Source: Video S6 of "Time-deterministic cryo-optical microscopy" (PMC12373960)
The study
The authors built an open-top chamber on an inverted microscope in which living cells are frozen during imaging by applying a cold liquid cryogen (isopentane and propane, about −185 °C) from above. They test what this does to moving cells, ions and fluorescent probes, and use the frozen samples for longer-exposure imaging.

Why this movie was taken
It is a further example of freezing during calcium imaging. Cultured neonatal rat cardiomyocytes are loaded with the calcium indicator Fluo-4 (black to orange to yellow; brighter when free calcium rises, though temperature and local surroundings also affect it). No cryoprotectant (trehalose) was added. Single panel, widefield fluorescence, 100 frames per second (10 ms apart); the printed clock runs from −2000 ms to 390 ms. The top banner reads "Live" (red) or "Cryofixed" (blue). Display brightness may have been normalised frame by frame, as in the paper's main example; this is not stated for this movie. Scale bar 10 µm.

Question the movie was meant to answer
How do the calcium signal and the shape of the cells behave before, during and after the cryogen is applied?

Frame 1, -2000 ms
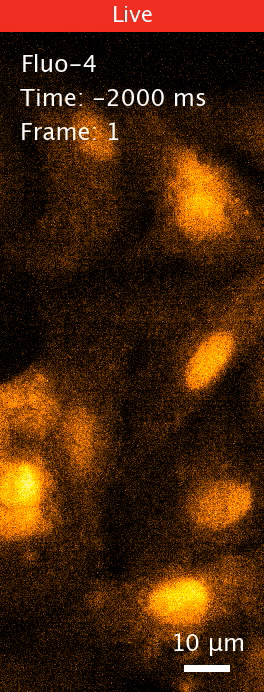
These neonatal rat cardiomyocytes appear to be between beats, with low free calcium in the cytoplasm, although a single frame cannot prove it. Fluo-4 is faint across the spread cell bodies and strongest in smooth ovals roughly 10 to 15 µm long. Their size and shape suggest nuclei, where the dye often looks brighter at rest in other cells, partly because the nuclear environment alters its fluorescence and the nucleus is thick. The broader, irregular bright patches may be rounded or thicker cell regions, so brightness here does not rank the cells by calcium.

In a beating cardiomyocyte, depolarisation opens L-type calcium channels, and the entering calcium triggers ryanodine receptors to release much more from the sarcoplasmic reticulum. Calcium binds troponin C and the myofibrils shorten; SERCA and the sodium-calcium exchanger then clear it within several hundred milliseconds. Neighbours coupled by gap junctions can fire nearly together, so a beat should light up the now-dim cytoplasm across many cells.

The cells are still live, two seconds before time zero. The experiment asks whether sudden cold can halt this cycle and hold calcium and cell shape in place, without cryoprotectant to limit ice damage. Cold also changes Fluo-4 itself, so later brightness will not report calcium alone.

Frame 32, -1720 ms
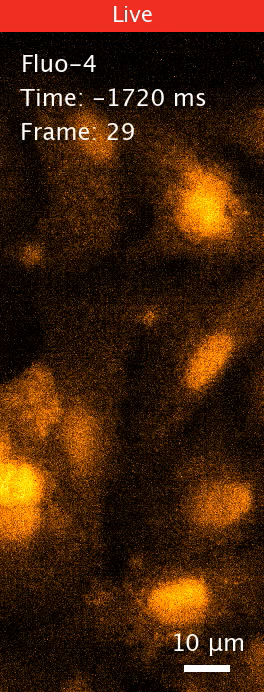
The upper bright cell is probably clearing calcium from one side: Fluo-4 in its extension fades by almost a third, mostly in the first 200 ms, while the rounded core stays bright. That pace fits SERCA and the sodium-calcium exchanger finishing a transient or local wave, with the core, perhaps nuclear, lagging. The three oval nuclei in the cells below also dim, by 15 to 25%, while resting cytoplasm beside the upper cell holds within about 5%, so display scaling is not the cause. A slow nuclear calcium decline after an earlier release fits: in adult rat heart cells nuclear calcium decays over about 1.2 s, against 0.4 s in the cytoplasm [PMC6373492].

The bright cell cluster at the opposite edge hardly moves, its inner margin staying within about 0.5 µm. Its signal shifts instead toward the field edge, perhaps as calcium rises there and falls on the inner side.

Two release sites, 2 to 3 µm wide, fire from about -1740 ms, one below the resting upper-left cell and one near the elongated nucleus. No calcium rise sweeps the field, so no shared beat begins here. My earlier "between beats" was too broad: some cells may already have been recovering from a calcium release at the start.

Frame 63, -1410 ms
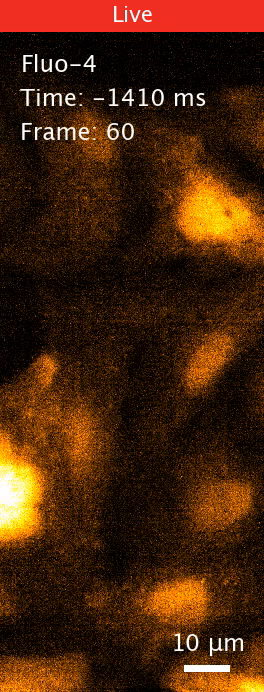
The cells are probably running local calcium waves rather than a shared, action-potential-triggered beat. In the upper cell, Fluo-4 rises within about 50 ms in a spot a few micrometres wide beside a small dark inclusion, joins the bright core by about 100 ms, then extends more slowly outward. A second faint rise appears in its opposite process near the end. Released calcium opening neighbouring ryanodine receptors, or IP3 receptors, could relay such fronts.

This reignition supports the earlier calcium-clearance reading over a shape change, since the core and inclusion stay almost in place. The two small releases that fired before -1720 ms fade over roughly 100 ms without spreading, so a site can open without recruiting its neighbours.

Elsewhere, the left-hand cluster brightens from the field edge, and its initially dimmer lobe gains more than half in the last 100 ms or so, as if a wave sweeps through it. The process above it dims except at its tip, perhaps where a passing front has reached. Cells along the lower edge brighten on their own schedule.

The oval nuclei are now 30 to 40% dimmer than at the start, while resting cytoplasm is unchanged. That supports slow nuclear calcium decline over rescaling or bleaching, which would dim both.

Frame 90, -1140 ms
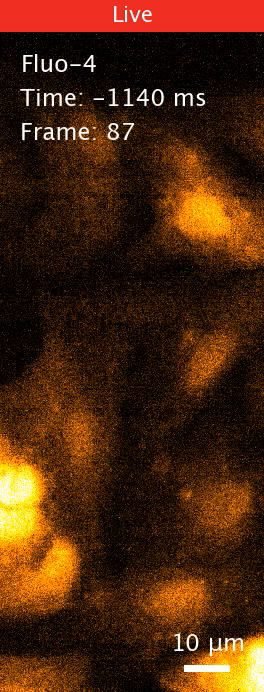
A calcium wave is now crossing the cell below the bright left-hand cluster. Fluo-4 first rises where that cell meets the field edge, from about -1400 ms, so the wave may have started out of view. From -1320 ms the front advances about 12 µm in 180 ms, or roughly 65 µm/s. That pace fits relay between ryanodine receptors as calcium diffuses from one release site to the next; an action potential would trigger the whole cell almost at once. From about -1230 ms the front hooks toward the cluster around a still-dim patch, perhaps a nucleus, an organelle-poor region or refractory release sites.

The process beside the dark gap supports the earlier passing-front idea: its bright tip creeps outward, narrows and is gone by -1190 ms. The upper cell's signal reaches both extensions and then fades back toward its core, as expected if SERCA and the exchanger are clearing calcium. Beside one oval nucleus a release about 4 µm wide builds from -1320 ms, peaks near -1280 ms and fades over the next 100 ms or so without becoming a wave. A cell at the lower edge of the field flares to near saturation over the same period. These cells keep separate timing, still without a shared beat.

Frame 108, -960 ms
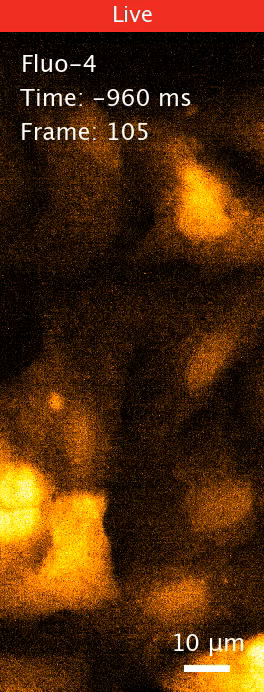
The calcium wave below the left-hand cluster has now filled the far end of its cell and stopped at one side. The Fluo-4 front moves sideways about 6 µm in the first 90 ms, near its earlier 65 µm/s, then halts from about -1020 ms along a sharp, slightly concave line, probably the cell border. The other front keeps climbing, about 10 µm over the interval, so release is still being relayed where sarcoplasmic reticulum remains ready. The dark side beyond the border stays dim: gap-junction flux may be too small to trigger release there, or the cells may not be coupled. The patch beside the cluster also stays dim although calcium has passed around it, which favours a nucleus or release-poor region over a brief refractory state.

The upper cell reignites from about -1020 ms, its signal spreading from the core toward one process. In the final frame, a spot about 3 µm wide appears in the cell above the cluster, possibly a new release site.

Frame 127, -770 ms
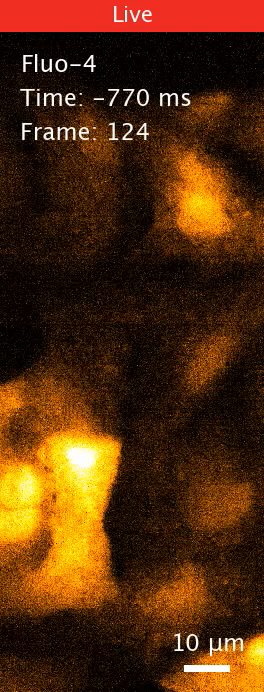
The calcium wave beside the left-hand cluster keeps regenerating, while a second release nearby dies out. The Fluo-4 front climbs another 12 µm or so in 190 ms, close to its earlier 65 µm/s, and the cytoplasm behind it stays bright, so release still outpaces clearance by SERCA and the exchanger. Its flank holds the same sharp, pinched outline, supporting a cell border there.

From about -830 ms the strongest signal develops just behind the front, where it overruns a faint oval, probably a nucleus. Calcium may be entering through nuclear pores, but a thicker cell centre or stronger local release would look similar.

The spot above the cluster was a real release site: it widens to about 5 µm by -900 ms, then blurs and fades, probably because too few neighbouring receptors were recruited. Another rise appears at the field edge near -830 ms and may be a wave arriving from outside. The cluster itself holds its signal within about 5%, so its calcium is neither clearing nor rising much.

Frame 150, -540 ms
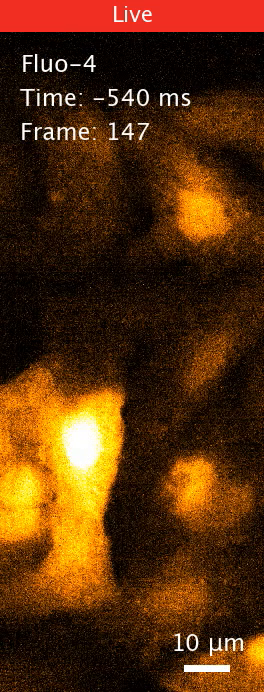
The wave beside the left-hand cluster is slowing but still regenerating. Its gap-facing front runs near 55 µm/s until roughly -690 ms, then falls to around 40 µm/s, as if release sites ahead are sparser, less loaded with calcium or partly refractory. Behind it, Fluo-4 saturates progressively in the wave's direction until it fills a smooth oval about 7 by 11 µm. That outline supports the nuclear reading: calcium probably enters through nuclear pores, though dye behaviour in the nucleus exaggerates the rise.

Across the dark gap, two release sites fire together at -690 ms, about 15 µm apart. The one beside the faint oval starts 2–3 µm wide and grows to 12–15 µm by -540 ms, its edges spreading at roughly 35 µm/s. The other, nearer the low oval nucleus, flares to a similar early brightness, then fades over about 100 ms without spreading, so only the first recruits its neighbours. The growing wave's patchy, notched interior suggests early clearance or a release-poor area.

The region above the cluster also brightens up to a pointed edge, so its earlier failed release did not leave it lastingly unresponsive. The upper cell's process fades toward its core, consistent with clearance.

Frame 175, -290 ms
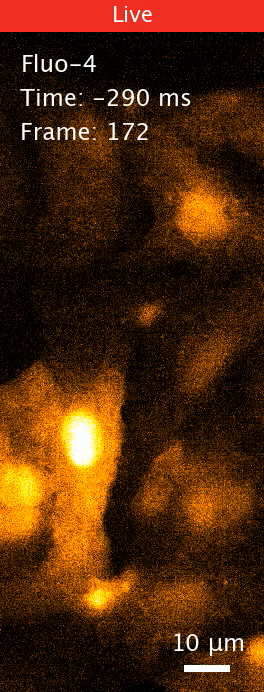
The large wave left of the dark gap is dying out as clearance overtakes release. Its leading edge gains only a micrometre or two and stops by about -450 ms, while Fluo-4 falls through the cytoplasm behind it. The oval within stays near saturation, which supports a nucleus: calcium there probably has to leave through the pores before SERCA and the exchanger can remove it.

At the far end of this cell, a new release starts near -410 ms. Its tip spreads sideways at roughly 60 µm/s until the patch is about 12 µm long. If this lies in the same cell, its sarcoplasmic reticulum has reloaded since the first wave; because the patch runs under the gap, it could instead be a neighbour's process.

Across the gap, the earlier wave fades at its origin, and two things follow. Beside the oval a second release about 4 µm wide rises within 20 ms near -410 ms, then fades over 150 ms without travelling. An arm of the older wave appears from about -400 ms and runs along the gap-facing edge at about 60 µm/s.

Higher up, a small spot appears by -320 ms and brightens. It lies at the site near the elongated nucleus that flashed around -1730 ms without spreading, so that site has fired again. Still no shared beat.

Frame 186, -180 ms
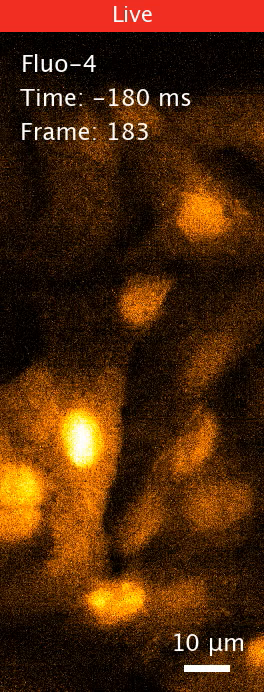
The cell across the dark gap is now carrying a two-ended calcium wave. From the gap-facing edge, two Fluo-4 fronts run apart, each covering about 10 µm at roughly 80–100 µm/s, while the stretch between them dims. Clearance behind moving fronts fits SERCA and the exchanger acting where release has ended. The lower front lights up part of what looked like empty gap, so I should correct that: some of the gap is resting cytoplasm.

The spot higher up was a successful release, unlike the failed flash at the same site about 1.4 s before its restart. It first elongates, then widens to about 10 by 14 µm; one side stops moving early, perhaps at a cell edge. Beneath the gap, the patch fills into a two-lobed block. Its outer margin looks sharp but has crept outward about 2 µm over the interval, so it is probably a slow front rather than a cell border.

The large left cell keeps recovering: its cytoplasm dims and its nucleus's saturated core shrinks, as expected if nuclear calcium is now leaving more slowly than cytoplasmic calcium is cleared. Its outline holds, and nothing yet suggests cooling.

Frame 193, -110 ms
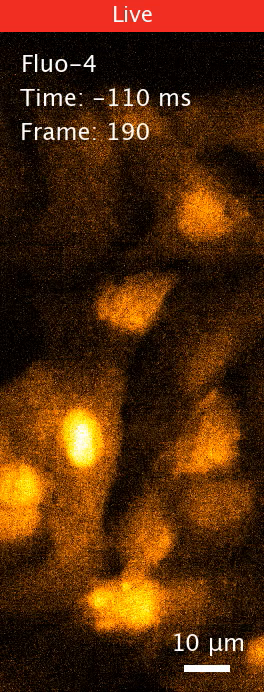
Calcium waves are still regenerating in several cells, and two fronts are closing on each other below the dark gap. The lower front of the two-ended wave bulges sideways and sends a narrow bridge of Fluo-4 signal to the two-lobed block by about -130 ms. If both lie in one cell, the waves should extinguish each other, because release sites behind each front are refractory; overlapping neighbours would look the same.

The block's outer margin now advances 4–5 µm at roughly 65 µm/s, faster than before, which confirms it as a moving calcium front.

The opposite front of the two-ended wave widens into a wedge at roughly 65 µm/s. Higher up, the other release advances about 5 µm away from its pointed edge, at some 70 µm/s, while that edge moves little, supporting a boundary there.

The large left cell keeps clearing calcium, its nucleus fading last. Fronts at their usual speeds suggest the cells are still warm.

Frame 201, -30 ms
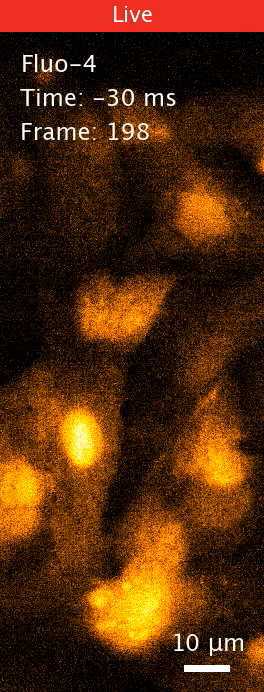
The two waves below the dark gap have now merged. Their narrow Fluo-4 bridge broadens to about 13 µm with no dim border left across it, which favours one continuous cytoplasm, though overlapping cells remain possible. Neither front visibly crosses into the other's territory, as expected if release sites there are refractory, but 80 ms is too short to see them extinguish. The block's free side still advances about 4 µm, at roughly 50 µm/s.

Across the gap, the wedge-shaped wave turns toward the faint oval. Its trailing part dims to a thin strand while a rounded bright centre forms ahead, perhaps calcium entering a nucleus. Higher up, the other release advances 4–5 µm, at some 55 µm/s, and its pointed edge stays fixed, again suggesting a boundary.

The large left cell's nucleus keeps fading slowly. A small rise at the field edge from -40 ms may be another arriving wave. Fronts remain within their earlier range of speeds, so cold has no visible effect yet.

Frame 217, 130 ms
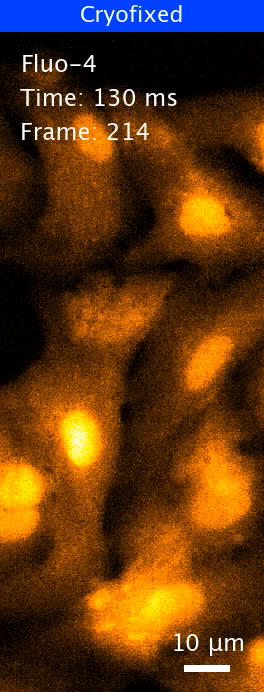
The calcium waves stop travelling as the cells freeze, although Fluo-4 intensity keeps changing. Freezing seems to reach the lower cells first: at -10 ms the merged block, the nucleus beside it and a neighbour at the field edge brighten by 10 to 35%, while the upper cells do not change until 0 ms. Staggered camera read-out could contribute to so short a delay. From -30 to 0 ms the upper release advances a last 2.5 µm; its front and the other wave margins then hold to within about 1 µm for 130 ms, when a 65 µm/s front would cover about 8 µm. Diffusion and ryanodine-receptor relay have evidently been arrested. The block's apparent sideways jump at 0 ms is largely the resting nucleus beside it lighting up, not a moving front.

Nuclei and resting cytoplasm nearly double, while the upper release appears to fade, its brightness relative to resting cytoplasm falling from about 4 to 2.4 at 0 ms and 1.5 by 130 ms. Signal stands further above the noise everywhere, even in the waves, so all regions probably gained light under a lowered display gain. A change of gain alone cannot flatten contrast. Cold probably brightens calcium-poor dye most, but cooling heart muscle within seconds also releases stored calcium [PMC3337403], so some late release is possible.

Nuclei and cell borders stay within about 0.2 µm of their live positions. Most of the "gap" proves to be dim cytoplasm beside a narrow slit, and the upper release now appears to lie within the large left cell, its fixed edge being that cell's border.

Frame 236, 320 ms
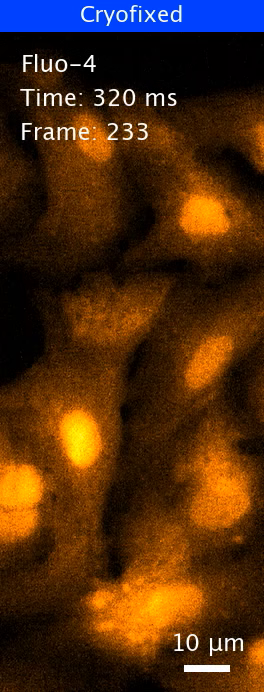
The frozen cells now hold their calcium pattern: Fluo-4 boundaries around the merged waves, the upper release and the nuclei stay within about 1 µm for another 190 ms. In warm cytoplasm a 65 µm/s front would have crossed about 12 µm, and buffered calcium diffusion alone should blur these edges by a few micrometres. Relay, diffusion and pumping therefore all appear stopped.

Nuclei, wave patches and resting cytoplasm become slightly dimmer together, little more than their frame-to-frame flicker. SERCA clearance would lower the cytoplasm first and leave nuclei behind, as in the live cells, so cooling of the dye, bleaching or display scaling is likelier. The wave patches' loss of contrast has nearly ended: the upper release slips only from about 1.5 to 1.4 times resting cytoplasm, as expected if most of the cold's effect on the dye came in the first 50 ms or so.

Cell borders and nuclei neither shrink nor tear. Granules in the merged block and the cleft between the cluster's lobes look somewhat crisper, perhaps from a small focus shift. Without trehalose, ice too fine for widefield imaging remains possible.

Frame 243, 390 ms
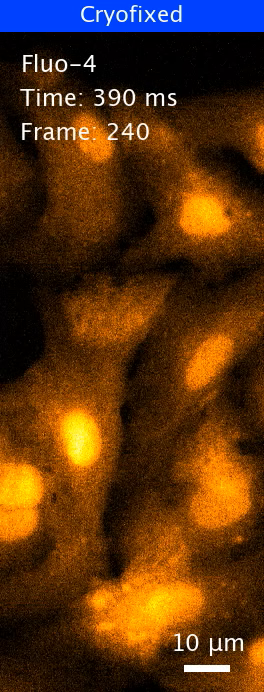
The frozen cells do not visibly change over these last 70 ms, so calcium release, diffusion and clearance still appear arrested. The edges of the merged waves, the upper release and the nuclei stay in place; since time zero, a 65 µm/s front could have travelled about 25 µm. Fluo-4 flickers slightly from frame to frame, and the left-hand cluster ends no dimmer than it began, so the small dimming I described earlier was probably flicker or display scaling rather than a sustained decline or bleaching.

The dye now probably reports the calcium bound to it as each region froze, altered by the cold, so the pattern records where the waves were better than how much free calcium they carried. Large-scale cell shape also survives without trehalose: borders, nuclei and the narrow slit hold, with no visible shrinkage or tearing. Myofibrils and fine ice are not resolved here, so damage at that scale remains untested.

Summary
These cardiomyocytes run local, self-relaying calcium waves until freezing arrests them. Calcium released from the sarcoplasmic reticulum probably opens neighbouring ryanodine receptors, while SERCA and the sodium-calcium exchanger clear calcium behind. Fluo-4 signal in the upper cell fades after -2000 ms and reignites twice (before -1410 ms; from about -1020 ms). A wave enters the large left cell from the field edge at about -1400 ms, runs mostly near 65 µm/s, slows after about -770 ms and stops by about -450 ms. It floods an oval, probably a nucleus, which is still bright at -30 ms after the cytoplasm has dimmed. Several small releases die out (-1730, -960, -690, -410 ms); others from -690, -410 and -320 ms grow into waves, and two merge by -30 ms. No shared beat appears. Cold brightens the lower cells at -10 ms and every cell by 0 ms, when the fronts stop. The pattern then holds in place to 390 ms, while wave contrast falls, mostly in the first 50 ms.

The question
Partly answered. Before cryogen, calcium fronts keep their usual speeds to -30 ms. Brightening starts at -10 ms in the lower cells, and from 0 to 390 ms wave edges hold within about 1 µm, when a 65 µm/s front could have covered 25 µm. Arrest of calcium movement is therefore clear. Calcium amount is not preserved in the brightness: the upper release falls from about 4 times resting cytoplasm (-30 ms) to 2.4 (0 ms) and 1.4 (390 ms), and dim nuclei double. Signal rises above noise everywhere, so display gain probably dropped too, but gain alone cannot flatten contrast. Nuclei, cell borders and the slit stay within about 0.2 µm of their live positions, without visible shrinkage or tearing. Fine ice damage remains unresolved, and so does timing within 10 ms.

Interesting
1. Release sites often fire without starting a wave. One near the elongated nucleus flashes at about -1730 ms and fails, then launches a wave at about -320 ms. Greater store load or a larger release could explain the difference. Confidence is high for the repeat at that site, low for cause. Caffeine-measured store content and faster imaging of single sites would test it. Neighbouring cells also stay asynchronous for two seconds; pacing with a voltage dye and dye transfer would test their coupling.

2. The large left cell's probable nucleus stays bright long after its cytoplasm dims, and three other nuclei dim by 40 to 60% over 1.8 s while resting cytoplasm in a neighbour loses only about 10%. Slow calcium exit fits adult rat nuclei, which decay over about 1.2 s [PMC6373492], and could prolong nuclear signalling. Confidence is moderate, since dye behaves differently in nuclei. Nuclear- and cytoplasm-targeted ratiometric sensors plus a DNA stain would test it.

3. Freezing flattens the contrast between waves and resting cytoplasm. Cold dye is likeliest, if calcium-poor Fluo-4 gains most light. Rapid cooling also releases stored calcium in heart muscle [PMC3337403], though over seconds, so the method might release some just before arrest. Confidence in such release is low. Freezing cells with stores emptied by thapsigargin, or loaded with a calcium-insensitive dye, at fixed display scaling, would separate these.

